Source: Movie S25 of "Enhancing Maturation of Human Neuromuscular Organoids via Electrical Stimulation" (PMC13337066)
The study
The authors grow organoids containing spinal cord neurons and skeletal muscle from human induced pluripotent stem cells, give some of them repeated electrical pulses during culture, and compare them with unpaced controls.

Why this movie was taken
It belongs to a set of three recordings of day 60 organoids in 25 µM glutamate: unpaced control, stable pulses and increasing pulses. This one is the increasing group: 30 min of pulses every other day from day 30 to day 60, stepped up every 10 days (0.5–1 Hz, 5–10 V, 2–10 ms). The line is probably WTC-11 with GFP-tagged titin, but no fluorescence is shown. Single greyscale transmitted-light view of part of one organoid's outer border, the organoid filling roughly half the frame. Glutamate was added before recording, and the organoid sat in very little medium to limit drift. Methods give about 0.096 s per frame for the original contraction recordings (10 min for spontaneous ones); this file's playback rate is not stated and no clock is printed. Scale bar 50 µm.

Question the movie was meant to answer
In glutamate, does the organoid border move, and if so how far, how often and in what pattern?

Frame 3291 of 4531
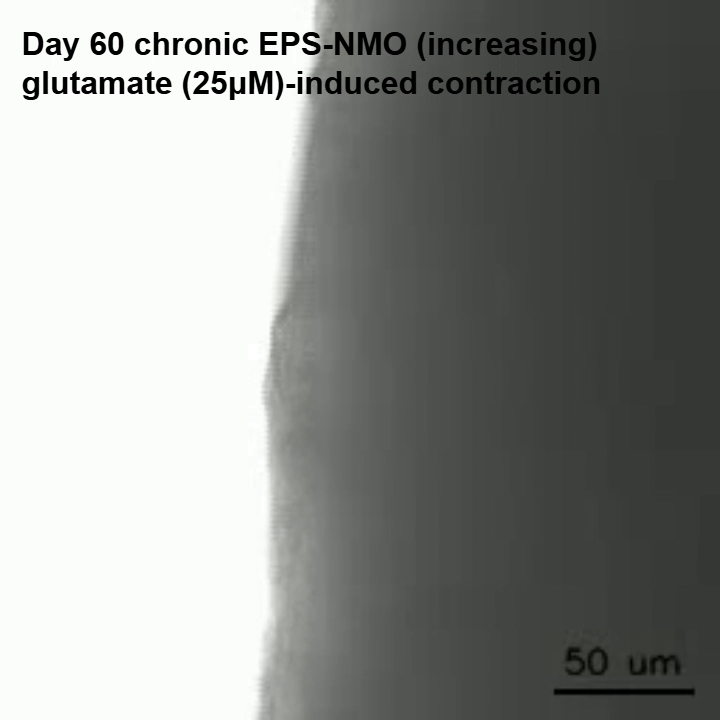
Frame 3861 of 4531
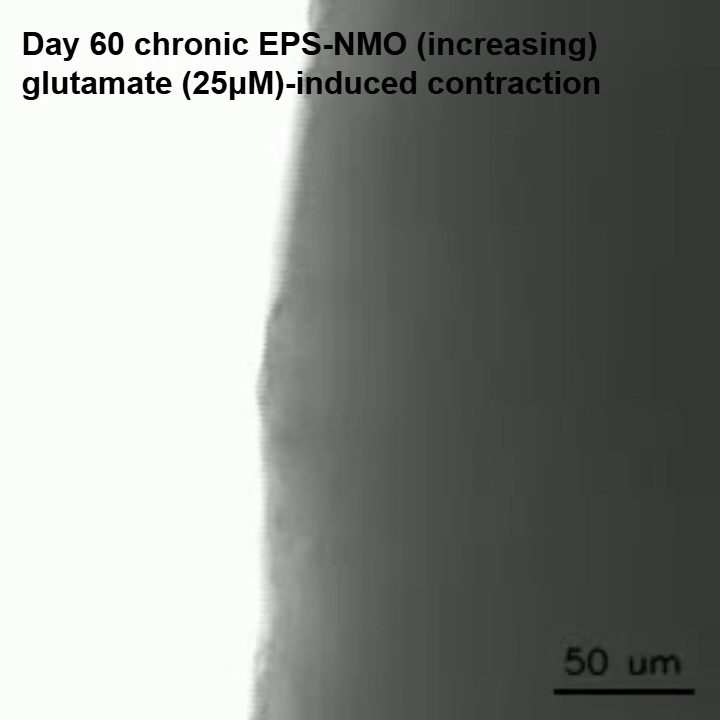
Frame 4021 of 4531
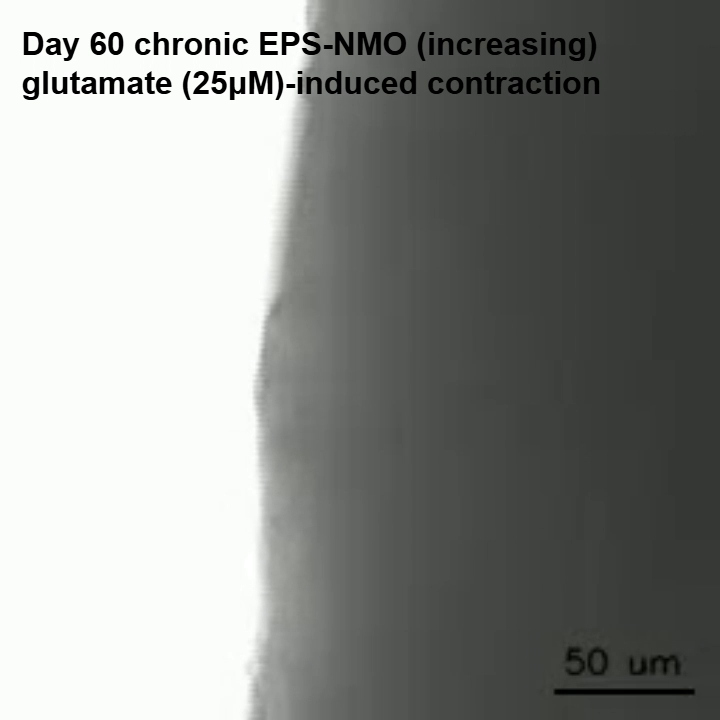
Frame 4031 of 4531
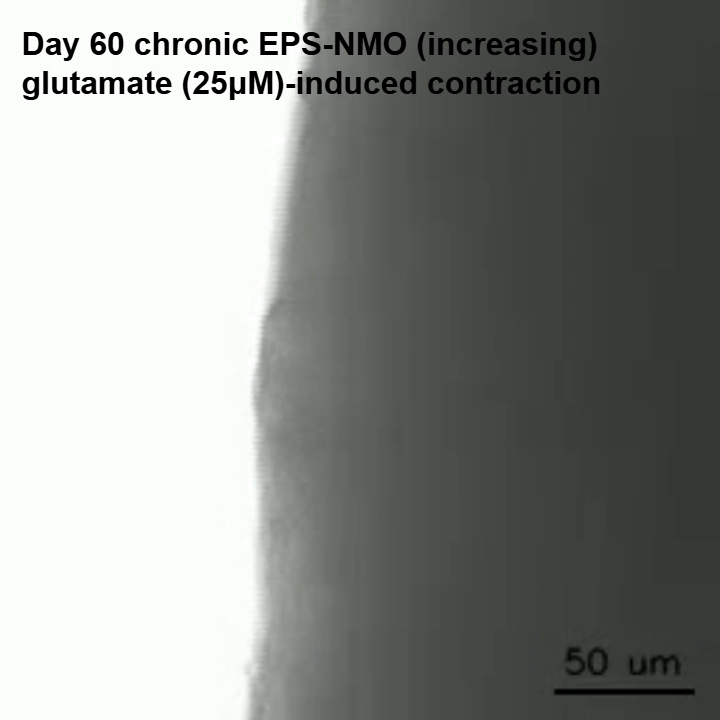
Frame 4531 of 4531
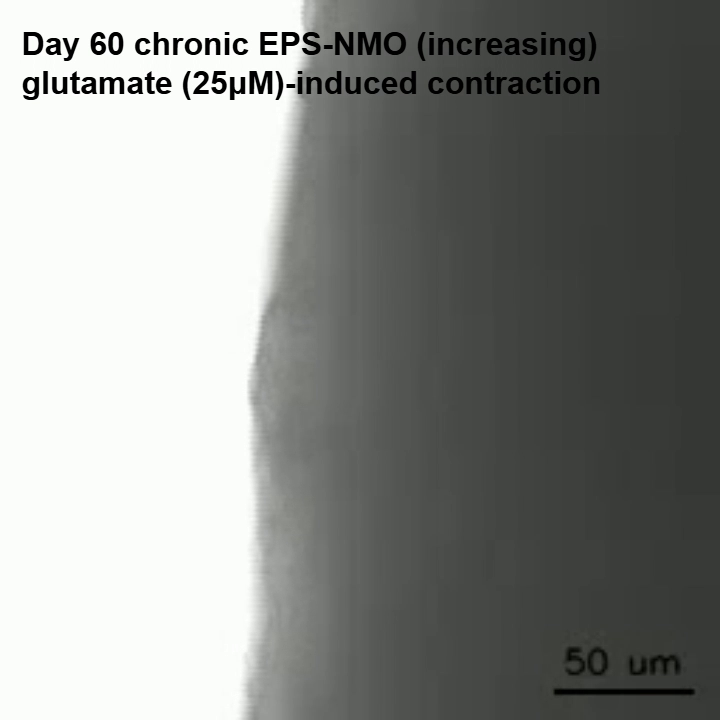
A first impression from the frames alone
Two clusters of weak lower-border twitches run at about the same slow rate, during a rest when nothing else is recruited. Seen in frames (from my notes): at least seven inward jerks of 1–2 µm in about 16 s, then, after a pause of nearly a minute, at least four in about 9 s. Both come to roughly 0.4 per second at 0.096 s per frame, or nearer 0.3 if the file really spans 10 min. A similar rate twice in the same patch suggests a local oscillator that switches on and off: one bursting motor pool, or one fibre group with its own calcium rhythm. Inference: the rate is close to the slowest pacing used in this group (0.5 Hz), so an imprint of the pacing rhythm is conceivable, but a natural slow rhythm is simpler. Counts are minimums and the displacements are near the edge-detection limit.

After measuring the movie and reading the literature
Local muscle twitch bouts, but unresolved rhythm
A patch of a lab-grown nerve–muscle tissue really does twitch weakly in two bouts about a minute apart, but with only every eighth video frame available, the apparent shared slow rhythm cannot be told from a sampling effect.

What is missing comes first. The claim needs inter-twitch intervals on every original frame, and only every eighth frame is available. The substitute test gave no support: in 0 of 2 bouts could the order of samples be told from a shuffle, and a regularity measure at the expected period gave p of 0.52 and 0.75. That test would have caught a perfect 0.43 Hz rhythm only about half the time and a 0.32 Hz rhythm hardly ever. The rhythm is unresolved, neither shown nor refuted.

The movement is real. Late in the recording, after the last large contraction, the lower border makes seven small inward jerks between frames 3497 and 3641 and four between 4193 and 4281, about 0.6–1.8 µm each and five to eight times the quiet floor. The movement is a local bend: it plateaus at the bottom and fades to almost nothing at the top, which a straight tilt fits much worse. The rest is not wholly silent, since the upper border also moves slightly around frames 4010–4190.

Why the two bouts share a rate is explained by sampling as well as by biology. Unrelated samples give a peak every three samples, 24 frames; the bouts average 24 and 29. In simulation, brief random twitches at 0.7–3 per second look like about 0.3 per second. The reader's listed frames suggest a still coarser every-10 view (inference). Against this, the intervals are somewhat even (p 0.11 and 0.14), so an oscillator keeps a modest chance.

Similar one-ended bouts appear in 3 of 5 other movies: four in S14, three in S13, one in unpaced S23, none in S24 or S12. The screen made one false hit in S25, so these counts are approximate. They show that glutamate and pacing are not required; with one movie per condition they support no group comparison. A pacing imprint has no support.

Best reading: ordinary local twitching near the bottom of the frame. That fibres there are the source, that one group makes both bouts, and whether nerve or muscle starts them are untested. The paper's analysis was built to include localized twitches but I found no rhythm measurement; its Figure 4f could not be opened. Small local contractions are known in human sensorimotor organoids (PMC8346474). What remains new is one organoid with two bouts, of low interest until the full-rate file is measured.

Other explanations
(a) True local oscillator near 0.3–0.4 Hz (motor pool or fibre calcium rhythm): about 20%. For: same patch in 2 of 2 bouts, low-side CVs, a simulated regular 0.4 Hz train gives 5–7 peaks. Against: no order beyond shuffle in 0 of 2 bouts, with lag-3 p 0.52 and 0.75 where power for 0.43 Hz is 0.5–0.6. Needed and not runnable: full-rate intervals.
(b) Pacing imprint: under 2%. For: rough closeness to 0.5 Hz. Against: rate set by sampling; group was paced at 0.5–1 Hz, stepped; MEA burst frequency reported similar across groups; one bout of the kind in an unpaced organoid. Needed: organoids paced at another frequency.
(c) Shake, tilt, drift or codec/line-comb artefact: about 3%. For: comb edges and compression changes between frames. Against: two trackers agree, local bend profile, 0.2 px quiet floor.
Nerve-driven versus muscle-autonomous: not separable; no drug or calcium signal here.

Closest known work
Nearest: PMC8346474 (opened, passages): human sensorimotor organoids; spontaneous contractions sorted into small and large, sites and rates counted, curare and botulinum toxin applied to large-contraction sites. Same: small local contractions of innervated organoid muscle. Differs: other culture, no on/off bout timing found in passages read. Left as new: only the description of two bouts in one patch of one organoid; the rhythm is not established. PMC13337066 (source, opened): same preparation, pools local twitches. PMC12232128 (opened, passages): neuromuscular organoid assembloids contract to glutamate; no local bout timing there. PMC4672046 (opened, passages): spontaneously contracting stem-cell myotubes with repetitive firing. PMC7198714 (not opened; abstract opening): network bursts in spinal slice cultures; a lead only.

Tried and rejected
Intermediate frames: view_frames returns only every 8th. First cluster detectors found nothing in S25 itself, failed the positive control, and are not used. Threshold spikes in S23 frames 1060–1150 looked rhythmic, but no matching movement was visible or registered: edge-halo artefact. Decimating to every 16 frames lengthened mean intervals (35–43 to 48–59 frames across five movies), but this would also drop peaks of a true rhythm, so it is not decisive. My earlier remark that tilt was not excluded is replaced by the fit; overlapping window counts (29 in S14) are replaced by merged bouts (4).

